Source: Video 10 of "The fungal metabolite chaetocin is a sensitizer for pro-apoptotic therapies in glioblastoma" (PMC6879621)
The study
The authors screen a library of drugs against chromatin modifiers in human glioblastoma cell lines, then study one compound, chaetocin, a fungal metabolite known as an unselective histone methyltransferase inhibitor. They test it alone and together with agents that promote apoptosis, such as TRAIL, FasL and BH3 mimetics.

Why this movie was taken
It is one of four matching movies (Videos 9-12: control, chaetocin, ABT263, both drugs). ABT263 is a BH3 mimetic that inhibits Bcl2 and BclXL. This movie is the chaetocin-only condition (100 nM); no ABT263 is present. It shows U87MG human glioblastoma cells in a single field in greyscale transmitted light; no fluorescent marker is described. Inverted microscope, 10x air objective, 37 °C, 5% CO2. Filming began right after the drug was added, one image every 5 min for about 24 h (288 frames). No clock or scale bar is visible in the first and last frames.

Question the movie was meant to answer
How do the cells look and behave over 24 h in chaetocin alone, and do any die, and when?

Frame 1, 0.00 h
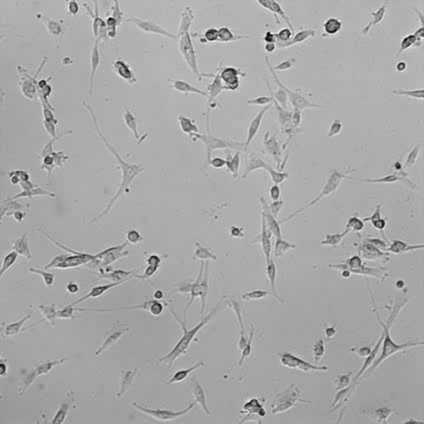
U87MG cells are adherent glioblastoma cells that crawl by pushing out actin-driven protrusions, gripping the substrate through integrins and hauling in the rear. In this frame most are spread, and many are spindle-shaped or have two or three long, thin processes, some reaching neighbouring cells. That shape requires live adhesions and a working cytoskeleton, so most of the population is viable and attached at low density, with bare substrate left to migrate into.

A minority are round, dark and refractile, alone or perched on spread neighbours. Some are probably in mitosis, when cells normally round up, and others loosely attached; the smallest dense spheres and a few knobbly clusters are more likely dead cells or fragments. Because the drug has only just been added, these are a baseline and cannot be credited to chaetocin.

Chaetocin inhibits histone methyltransferases and, in other work, also raises oxidative stress by disabling thioredoxin reductase. Either route could shift the balance between pro-survival Bcl2 family members and their pro-apoptotic partners, but with no ABT263 present, Bcl2 and BclXL remain free to guard the mitochondria. The test is whether cells keep moving and dividing, or retract, bleb and shrink as in apoptosis, and after what delay.

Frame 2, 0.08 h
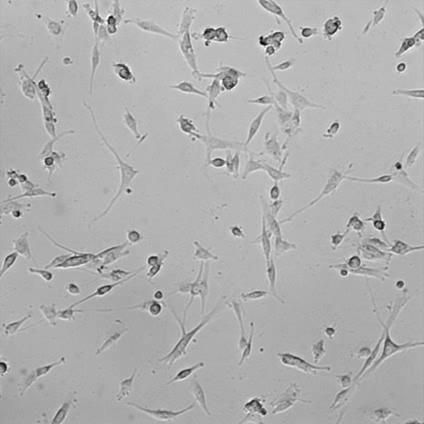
Most U87MG cells remain attached and spread, with their long processes still anchored, so there is no population-wide collapse in the first five minutes. Changes in the histone marks and gene expression would normally need longer to alter cell shape, although oxidative stress could act sooner.

The quickest changes are in compact, weakly spread cells. The large round cell near the upper right edge had a fairly smooth outline and is now lobed. Blebs can form this fast, when actomyosin pressure pushes membrane away from the cortex; they could mean early apoptosis, but also cell division or unstable adhesion. The isolated teardrop-shaped cell right of centre has rounded its body and now has small knobs at its tapered end, probably a tail detaching or blebbing. Beside the upper cluster, a spindle-shaped cell appears to have shortened into a compact body as its neighbours rearranged.

Slightly sharper focus exaggerates surface texture. None of these cells can yet be called dead or attributed to chaetocin.

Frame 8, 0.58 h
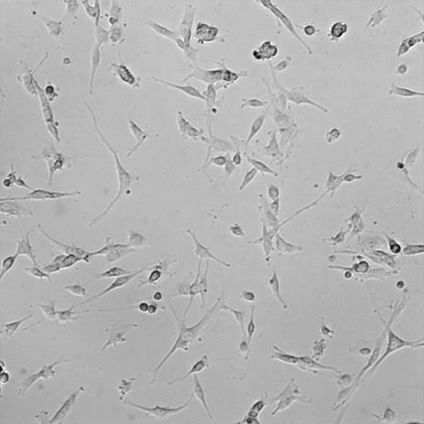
The U87MG population is still migrating, adhering and apparently dividing, so half an hour of chaetocin has not disabled the cytoskeleton. Right of centre, a cell at the end of a long process is pulled in against its neighbour, rounds up, then re-spreads as a spindle with a fresh protrusion pointing outward. Actomyosin contraction followed by new adhesion would do this; a dying cell would be expected to stay collapsed. In the left half, a round cell beside the large process-bearing group flattens back onto the substrate, again showing that rounding can be reversible.

Below it, the round cell with a long tail becomes two adjoining spheres between 0.33 and 0.42 h, most likely cytokinesis of a cell already in mitosis when the drug arrived.

The lobed cell near the upper right is now more compact and smoother, which weakens blebbing as a sign of its death. The isolated former teardrop cell remains small and knobbly, its fate unresolved. No death is clear yet.

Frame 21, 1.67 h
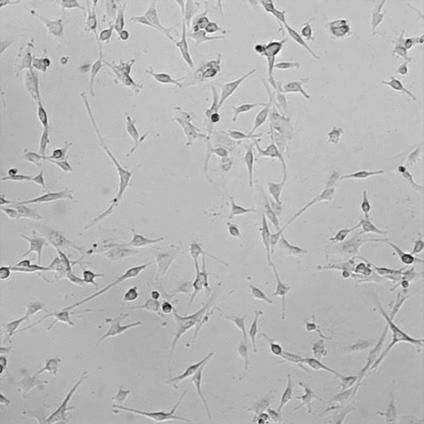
The U87MG population is still spreading and migrating, so 100 nM chaetocin has not visibly impaired adhesion or actin dynamics by 1.67 h. Near the centre, what is probably a single spindle cell rounds up by 0.75 h, then re-extends processes; so quick a recovery suggests detachment and re-adhesion rather than apoptosis or a full division. In the left group, the bridge between neighbours breaks by 0.92 h, leaving small dark fragments, while the cell beyond it survives as a process-bearing spindle.

Of the two spheres formed earlier, one appears to flatten while the other stays round, consistent with daughters re-spreading at different rates. Two other cells, one at the left edge and one beside those daughters, lose their elongated shape and round up by 1.67 h. They could be entering mitosis or detaching; later division, re-spreading or blebbing will tell.

The lobed upper-right cell has become paler and less refractile, and the small isolated cell right of centre now bears short projections, further weakening the case for early death. No cell clearly dies.

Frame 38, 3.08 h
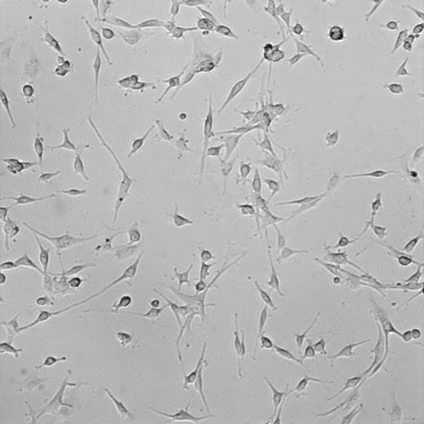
The U87MG population is still remodelling its adhesions and migrating at 3.08 h, with no widespread shrinkage or detachment. The long bipolar cell in the left half keeps one process anchored but abruptly loses the opposite one between 2.33 and 2.58 h, then extends a thin, pointed tip again. Sudden adhesion release and actomyosin recoil, followed by new protrusion, would explain this and require living machinery.

Rounding remains partly reversible. A spindle near the right edge rounds up by 1.92 h and is flattening by 3.08 h, while the rounded cell beside the earlier daughters regains a process; neither clearly divides, so temporary detachment fits better than mitosis. Beside the large branched cell at lower right, two adjoining spheres now sit where a single round cell appeared at 2.58 h, possibly a division.

The formerly lobed upper-right cell becomes compact, dark and granular, reopening the question of early death after its paler phase. Death is not established, and its abnormal shape at baseline argues against crediting chaetocin.

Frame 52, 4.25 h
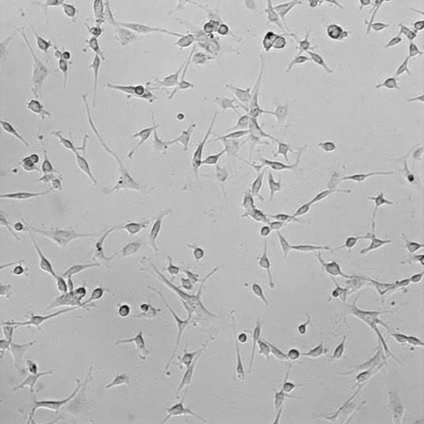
The U87MG population keeps crawling, contracting and re-spreading at 4.25 h, so four hours of chaetocin has still not shut down adhesion or actomyosin. In the lower left, the long process-bearing cell releases its outer tip by 3.25 h and its body is pulled back toward the neighbouring group, fastest before 3.50 h, as expected when adhesions let go under tension. The long bipolar cell draws in its lower process and spreads a broad fan instead. Near the centre, a cell balls up, migrates toward the left group and is an elongated spindle again by 4.08 h, so compaction alone still does not mean death.

The paired spheres at lower right flatten into two adjoining spindles, strengthening the division reading. A tailed cell below the left group rounds by 3.50 h and remains round: mitosis or detachment, not yet resolved. The dark upper-right cell stays granular with small lobes; it remains the best candidate for death, but without clear disintegration.

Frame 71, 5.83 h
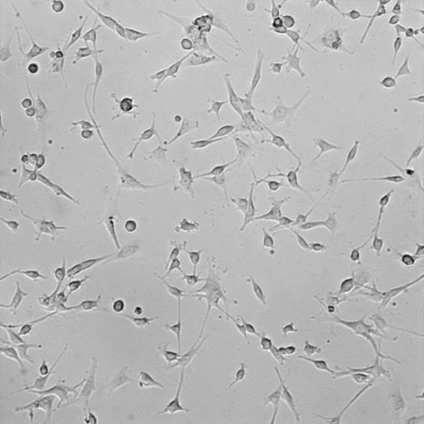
The U87MG population is still crawling and re-spreading at 5.83 h, and at least one cell appears to divide. In the upper left, a compact cell with small projections becomes a smooth sphere by 4.50 h, turns lobed at 5.58 h, and is two adjoining spheres by 5.83 h. That sequence fits mitotic rounding and cytokinesis, so chaetocin has probably not blocked this cell's entry into or exit from mitosis.

Nearby, two linked spindles ball up together by 4.75 h. One has regrown processes by 5.83 h, which fits adhesion loss and recovery; its partner is still a smooth sphere without processes, so mitotic entry is possible there.

The dark upper-right cell flattens into a broad, granular cell with tapered processes, so my reading of it as the best death candidate now looks wrong. The rounded cell below the left group has neither divided nor spread after more than two hours; mitotic delay or detachment could explain this.

A spindle carrying a dark sphere contracts into a dense body with radiating projections. It may be dying, but it shows no clear disintegration.

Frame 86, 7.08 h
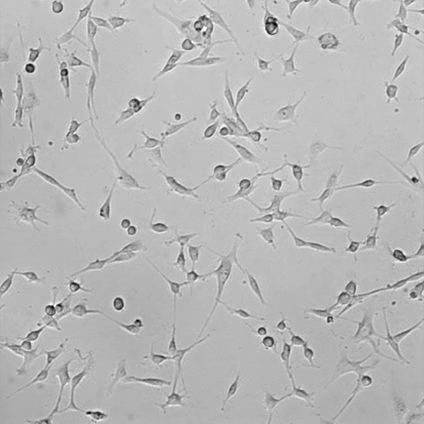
The U87MG population is still dividing and migrating at 7.08 h, so chaetocin has not visibly imposed a general mitotic block. The two daughters in the upper left flatten by 6.66 h into end-to-end spindles, completing the division suggested earlier. Just below them, the sphere left from the paired rounding blebs at 5.91 h and is two near-equal spheres by 6.16 h, so that cell was in mitosis. Its daughters do not spread cleanly: one becomes knobbly from 6.49 h, small dark fragments appear beside it, and by 7.08 h the two form a single lobed body. Either separation is failing or one daughter is breaking up.

Beside the long bipolar cell's lower neighbour, a smooth sphere stays round until 6.57 h and becomes two equal spheres by 6.66-6.74 h, as in cytokinesis after mitotic rounding. Another large sphere, lower in the left half, remains undivided and unspread; mitotic delay and detachment are both still possible.

The dense body with radiating projections loosens by 6.25 h and is a process-bearing spindle group carrying a sphere by 7.08 h, so my suggestion that it was dying now looks wrong.

The granular upper-right cell pulls back into a rounded body, and a nearby cluster condenses into a dark, vacuolated-looking mass. Both could be stressed, but neither clearly blebs apart, so death remains unproven.

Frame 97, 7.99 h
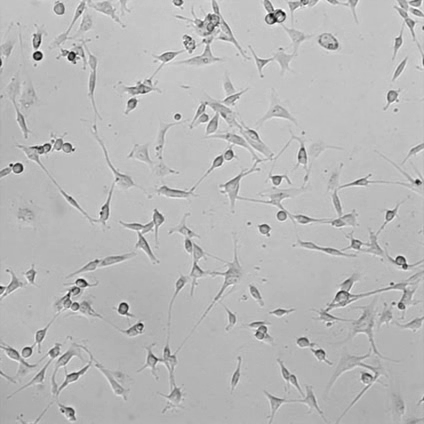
U87MG cells are still attached, motile and able to divide at 7.99 h, although a few bodies change abruptly enough to raise the question of death. The smooth sphere beside the upper cluster, round throughout this interval, turns into a knobbly, grape-like body between 7.74 and 7.83 h and is still blebbing at 7.99 h. Two processes driven by cortical actomyosin would do this: apoptotic blebbing, or the polar blebbing of a mitotic cell starting cytokinesis. The second is at least as likely, because the previous two dividing spheres in the upper left also became lobed just before they split. In the upper left, a spindle carrying a dark sphere contracts into a lumpy mass by 7.66 h, then a dark body with projections; earlier compact cells recovered, so its fate is open.

The paired daughters in the left half re-spread as spindles by 7.74 h, confirming the division. The large undivided sphere below them has regrown a process by 7.40 h, favouring detachment or mitotic slippage over lasting arrest. The spiky cell at the left edge retracts its projections and becomes a faint patch, either very thin or losing its contents.

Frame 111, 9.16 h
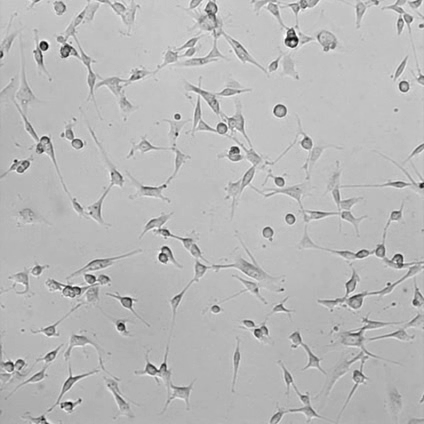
The grape-like body beside the upper cluster completes cytokinesis: its blebs settle into two adjoining, equal spheres by 8.32-8.49 h, and both have spread into spindles by 9.16 h. The violent blebbing was therefore cortical activity of a dividing cell, and blebbing alone is a poor marker of death here. The faint left-hand patch also regains a broad, thin fringe, so it was flat rather than emptying.

Near the centre, a spindle and the rounded cell linked to it lose their long tether to a lower-left neighbour between 8.74 and 8.99 h and recoil into a doublet. One of the two condenses into a very dark, lobed body by 9.16 h while its partner stays paler and rounded. Recoil alone would darken a cell, but this degree of condensation could also be an early step of apoptosis.

The long-undivided sphere in the lower left is now a bipolar spindle without visible division, favouring detachment or mitotic slippage. A broadly spread cell right of the central group becomes a smooth sphere by 8.58 h, probably entering mitosis. The upper-left dark mass is still compact and unresolved, so no death is established.

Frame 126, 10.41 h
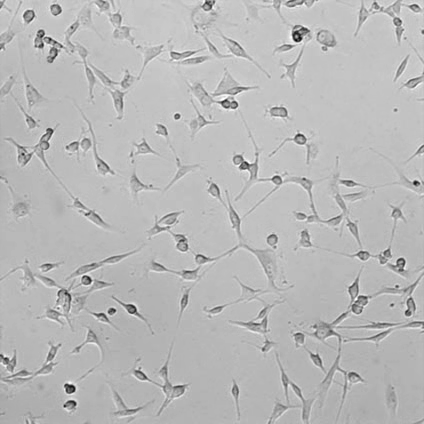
The U87MG cells are still attempting cytokinesis and rebuilding adhesions at 10.41 h. The smooth sphere right of the central group, which I suspected of entering mitosis, blebs into lobes at 9.49 h and is a doublet by 9.74-9.83 h, so rounding to cleavage took roughly an hour. By 10.41 h the doublet sprouts short projections, but the cleft between its halves has become faint, so separation may not be complete. A smaller sphere below it turns irregular at 9.33 h, then becomes two bodies by 9.83 h, probably another cytokinesis; the round cell beside it stays undivided. Left of centre, a dark doublet separates and stretches into two linked spindles, consistent with daughters re-spreading.

The unresolved upper-left mass opens between 9.58 and 9.83 h into a chain of small dark lobes. Apoptotic fragmentation is possible, but several compact cells separating would look similar. In the lower left, a branched spindle rounds up into a dark body beside a lumpy cell between 9.65 and 10.07 h, and both stay compact. Near the centre, the condensed lobed cell stays dark, pressed against a Y-shaped neighbour. The granular upper-right cell stays rounded with a small bleb. These are candidates for death, not established deaths.

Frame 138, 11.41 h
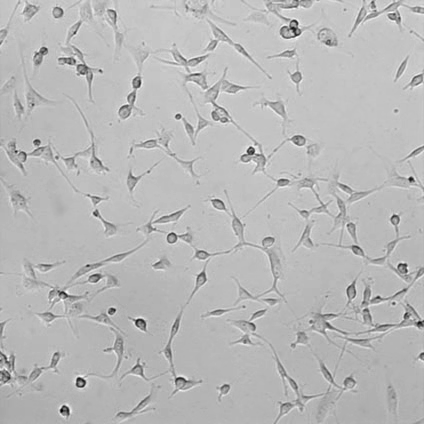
Most U87MG cells keep exchanging contacts and rebuilding adhesions at 11.41 h, but three condensed cells fail to recover. The two dark, compact bodies in the lower left stay small and unspread for the whole hour as they drift apart. Near the centre, the dark lobed body pressed against the Y-shaped cell has now stayed condensed for over two hours and is smaller at 11.41 h. Lasting adhesion loss with shrinkage makes all three possible deaths, though none has clearly fragmented.

Elsewhere compaction still looks reversible. The upper-left chain regroups into separate compact cells, at least one attached to a spindle with processes, so apoptotic fragmentation now looks less likely. The dark, vacuolated mass near the top loosens into distinct spheres, more like clustered round cells than one dying cell. Left of centre, a compact cell is drawn along a neighbour's process and re-spreads, while the linked spindles above contract into a bead-like chain by 11.24 h.

The doublet right of the central group loses its cleft by 10.57 h and flattens as one broad cell with several processes. Its furrow had formed and then disappeared, so this most likely was failed cytokinesis by furrow regression, which would leave one cell with two nuclei, although no nuclear marker shows that.

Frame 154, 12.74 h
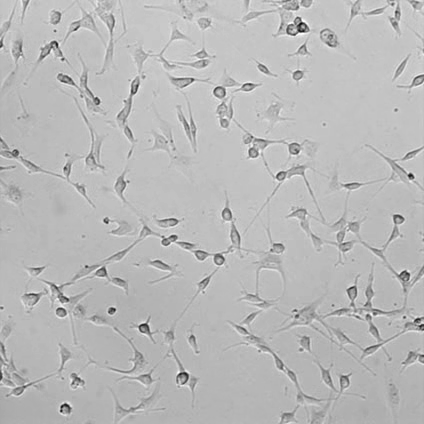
Two U87MG cells show changes best explained by apoptosis while most of the population keeps its adhesion and contractility at 12.74 h. Near the centre, the condensed body against the Y-shaped cell sheds beads at 11.5-11.7 h, breaks into small pieces by about 12.0 h, and by 12.74 h a pale, swollen, grainy vesicle lies in its place. Condensation, fragmentation and then swelling fit apoptosis followed by loss of membrane integrity. In the lower left, the upper dark body stays compact for about two and a half hours, then breaks abruptly at 12.74 h into pale lobes around a dark core less than half its former area. Apoptotic blebbing is the likeliest reading. Its partner stays shrunken and dark.

Recovery and division continue elsewhere. The upper-left compact cells and the bead-like chain to their right stretch back into spindles, further weakening fragmentation there. Left of centre, a smooth sphere turns irregular by 12.32 h and is a tight doublet by 12.74 h, probably cytokinesis. In the upper left, a long-tailed cell moves away and its tail pulls free by about 12.4 h; the separate small spindle at its foot thins to a faint, spiky patch with dark specks, either flattening or losing its contents.

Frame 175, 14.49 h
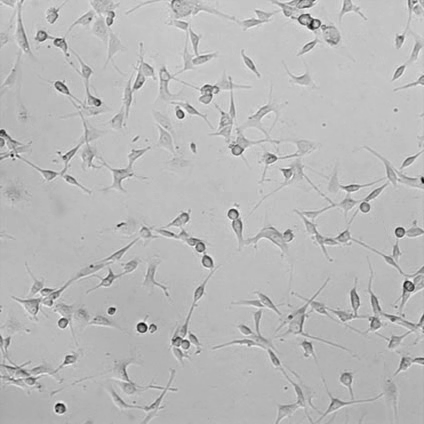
One U87MG cell in the lower left dies in this interval: the body that broke into lobes at 12.74 h loses its pale blebs within about 20 minutes, its dark core stays at roughly a quarter to a third of its former area, and by 13.74 h it is gone. A cell that re-spread would have grown instead. Near the centre, the pale, grainy vesicle beside the Y-shaped cell persists to about 14.1 h and is no longer visible by 14.49 h, as expected of a ruptured apoptotic cell. Its neighbours survive, so these are individual deaths, and nothing ties them to chaetocin.

Mitosis continues. The doublet left of centre spreads by 13.32 h, supporting cytokinesis. In the lower centre, a large sphere blebs violently at 13.66 h, then becomes two spheres by 13.82-13.91 h; polar cortical blebbing would explain this. Beside the upper cluster, a spindle rounds up at 13.07 h against a smooth sphere, which keeps its full size and is not divided by this contact; the sphere itself becomes lobed at 14.49 h, perhaps starting cytokinesis.

A spiky cell to the left of the blebbing sphere retracts by 13.66 h, becomes a dark sphere and sheds a smaller, lobed body from one process by 14.49 h. Apoptosis is possible, but the main body is smooth. The lower-left death's former partner remains shrunken.

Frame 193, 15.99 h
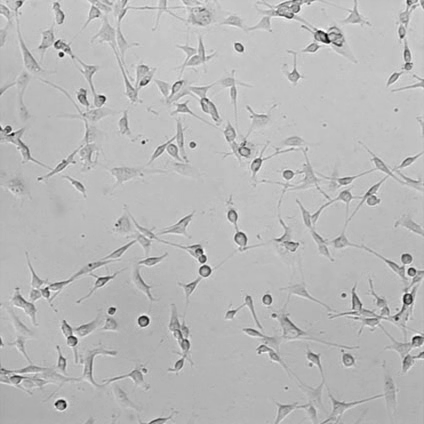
At 15.99 h the U87MG population is still extending and rebuilding contacts, so 16 h of chaetocin alone has not produced widespread death. The branched cell right of centre links to neighbours through long, thin processes by 15.24 h, while a round cell pressed against its body becomes crumpled and begins to flatten. In the upper centre, the rounded cluster that includes the sphere that turned lobed at 14.49 h stays compact until about 15.65 h; its cells then flatten, the first by 15.74 h, a recovery that again needs working adhesions. In the left-centre chain, a round cell becomes lobed near 15.0 h and is two small spheres by 15.49 h, probably cytokinesis.

Rounding is abrupt in two isolated spindles: one in the lower centre becomes a sphere between 15.49 and 15.65 h, another near the top between 15.74 and 15.90 h. Mitotic entry and detachment are both possible.

The death candidate in the lower left loses its smaller companion by 14.99 h but remains a smooth, intact sphere. The companion drifts away as a small fragment, so my apoptotic fragmentation reading is weaker. The smaller dark body nearby was already present in the first frame and has never spread, so it is more likely a dead cell or fragment that predates the drug than a new death.

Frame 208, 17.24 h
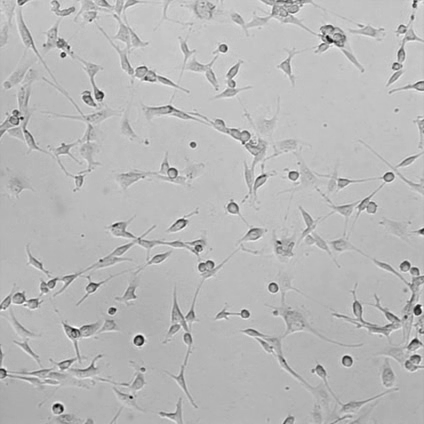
U87MG cells are still cycling between detachment and re-adhesion at 17.24 h, and probably dividing, so chaetocin alone has not visibly arrested the population. In the lower centre, the tethered sphere beside the long-process group cleaves at 16.07-16.24 h into two adjoining, similar-sized spheres, probably by cytokinesis, although re-spreading has yet to confirm it. Above, an oval cell in a tethered chain rounds into a sphere by 16.41 h, then flattens back into a spindle by 16.90-17.07 h without dividing. That reversal points to transient loss of adhesion, not mitosis.

The spindle near the top that had just rounded re-extends by 16.41 h, then balls up again by 16.82 h, favouring unstable adhesion over mitosis. The lower-centre sphere has neither divided nor spread after about 1.5 h. In the upper centre, separate cells compact into a row, then stretch into a continuous chain, as contractile cells pulling through shared contacts would.

Right of centre, the branched cell pulls in its long processes while the crumpled neighbour lies over its body. Together they look like one ragged cell, but two cells are involved, and neither clearly fragments. The lower-left sphere remains rounded and unspread, so its death is still unproven.

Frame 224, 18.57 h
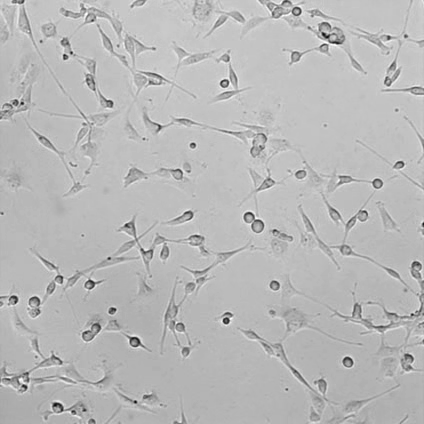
The strongest remaining death candidate proves viable: the dark lower-left sphere sends out a short process by 17.49 h and is a bipolar, tailed cell by 18.57 h, so my suggestion that it was non-viable was wrong. Regrowing processes needs live actin and adhesions, and shows that hours of rounding in chaetocin can be reversible. The small dark body near it, unspread since the start, is unchanged.

The doublet on the long-process cell separates and spreads into spindles from 18.15 h, supporting cytokinesis. The paired spheres near the centre are not daughters: a tailed cell and a neighbouring spindle round up separately by 17.65 h, then come together. Mitotic entry or detachment could explain each. The isolated sphere to the right of the large branched cell, rounded for about three hours, still neither divides nor spreads, leaving mitotic delay possible.

Right of centre, the ragged body resolves into two cells by 17.7-18.6 h: a pale, flat cell with a visible nucleus, and a neighbour contracted into dark knobs along its upper edge. The flat cell is intact, so fragmentation of one dying cell is unlikely. A linked pair below centre collapses abruptly between 18.32 and 18.57 h; earlier collapses recovered.

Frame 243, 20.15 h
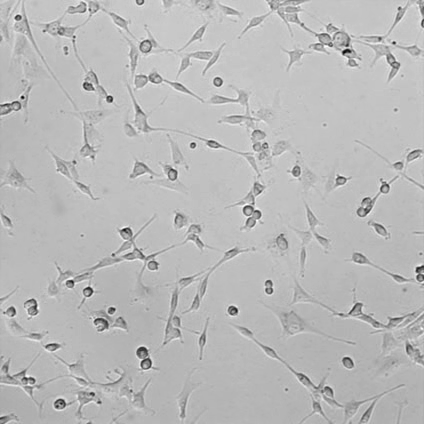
Cytokinesis continues about 20 h into chaetocin, further evidence against a general mitotic block. One of the two apposed spheres near the centre cleaves into two smaller, equal spheres between 18.90 and 19.07 h, and one of these starts to elongate by 20.15 h. It had been a spindle until about 17.5 h, so mitosis took roughly an hour and a half; the neighbour that rounded beside it is still undivided.

The sphere left of the large branched cell pinches into two lobes at 19.15 h, blebs violently until about 19.5 h and settles into a compact doublet by 19.9 h. That order, furrow first and blebbing after, fits cytokinesis better than apoptosis, although neither half has spread. The recovered lower-left cell rounds again by 18.82 h. A second, equally large dark sphere appears beside it between 19.32 and 19.40 h while the first keeps its size, so a detached cell has joined it and it has not divided.

Left of centre, a spindle rounds by 19.32 h and regains an irregular fringe. Right of centre, the contracted neighbour smooths into an oval body lying over the flat cell, so one is being covered or engulfed, without fragmentation. The isolated sphere right of the branched cell and the small dark lower-left body remain unspread.

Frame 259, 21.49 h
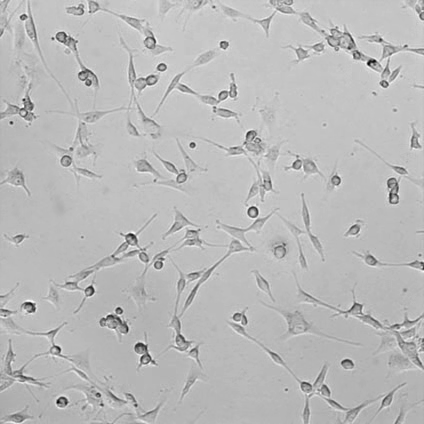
U87MG cells are still restoring adhesions after mitosis at 21.49 h, but one division fails. The doublet left of the large branched cell loses its cleft between 20.15 and 20.40 h, becomes a single kidney-shaped body, then extends as one spindle by 21.15-21.24 h. No second daughter leaves it, so the furrow most likely regressed, which should give one cell with two nuclei. It is the second clear case in this movie and argues against apoptosis, but without nuclear labelling or control rates it cannot be credited to chaetocin.

The two small spheres near the centre flatten between 20.40 and 21.07 h and give way to spread, elongated cells, supporting the cytokinesis reading. Their neighbour remains a smooth sphere, now undivided for almost four hours; mitotic delay or persistent detachment could explain this. In the lower left, the lower of the two dark spheres re-extends two processes by 20.5 h, partly withdrawn by 21.49 h, while the one that joined it stays round.

Two groups become more compact. Near the right edge, linked cells lose their connecting process by 20.40 h and end as a stack of rounded bodies. In the lower left, neighbours gather into a grape-like cluster by 21.24 h. Either could include dying cells, but adhesion loss and contraction also fit, and similar clusters have recovered.

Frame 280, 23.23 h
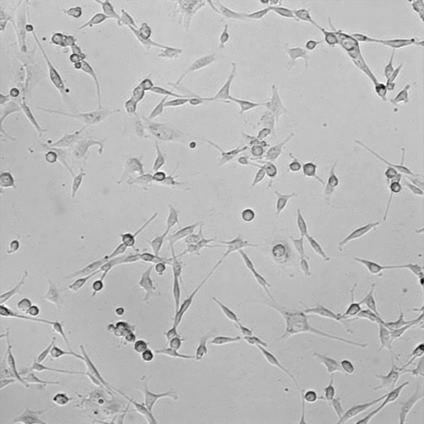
U87MG cells are still pulling on shared contacts and re-spreading at 23.23 h, so nearly a full day of chaetocin alone has not caused widespread death. The stacked bodies near the right edge loosen and regain long processes, and the compact upper-right group stretches into elongated, linked cells by 22.98 h. The small pair left of the large branched cell extends into spindles by 22.65 h. These recoveries need working adhesions and actomyosin, and weaken the case for death in those groups.

The grape-like lower-left cluster is different: it stays knobbly and unspread for about two hours, making it the best current candidate for apoptosis, although clustered live cells could look similar.

Beside it, the lower of the two dark spheres withdraws its processes between 22.05 and 22.23 h and rounds up again against its unspread partner, another reversal of adhesion and not a division. The large sphere near the centre remains smooth and undivided after more than five hours, consistent with mitotic delay or detachment. New rounding at the left edge and right of centre is still unresolved.

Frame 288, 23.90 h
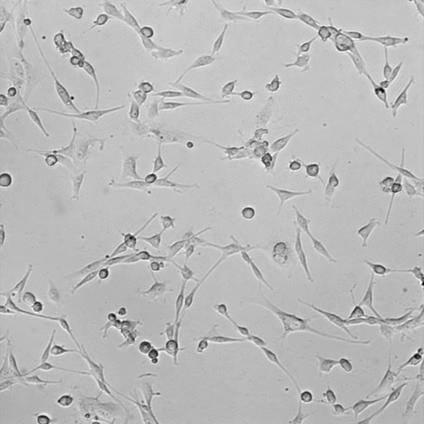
U87MG cells are still attached, contractile and re-spreading at 23.90 h, so about a day of chaetocin alone has not produced widespread death. The grape-like lower-left cluster puts out short processes from 23.57 h and flattens at its edges, so my reading of it as the best apoptosis candidate now looks wrong.

In the upper centre, linked spindles lose their shared tethers between 23.48 and 23.57 h and shorten into separate compact cells, as actomyosin recoil after adhesion release would do. The recently rounded left-edge cell regrows processes and crawls to the edge of the field.

Death remains possible in individual cells. The lower of two dark spheres beside the cluster bulges at 23.40 h and carries a small, dark satellite from 23.48 h. Shedding of so small a body from a shrinking, unspread cell favours apoptotic blebbing over division. Right of centre, the round body over the flat cell changes from one vacuole-like profile to two stacked ones from about 23.57 h, and the thin margin around it recedes. A cell engulfed by, or dying on top of, its neighbour would explain this; stress alone is also possible. The central sphere stays undivided after six hours. None of these events can be attributed to chaetocin from this movie alone.

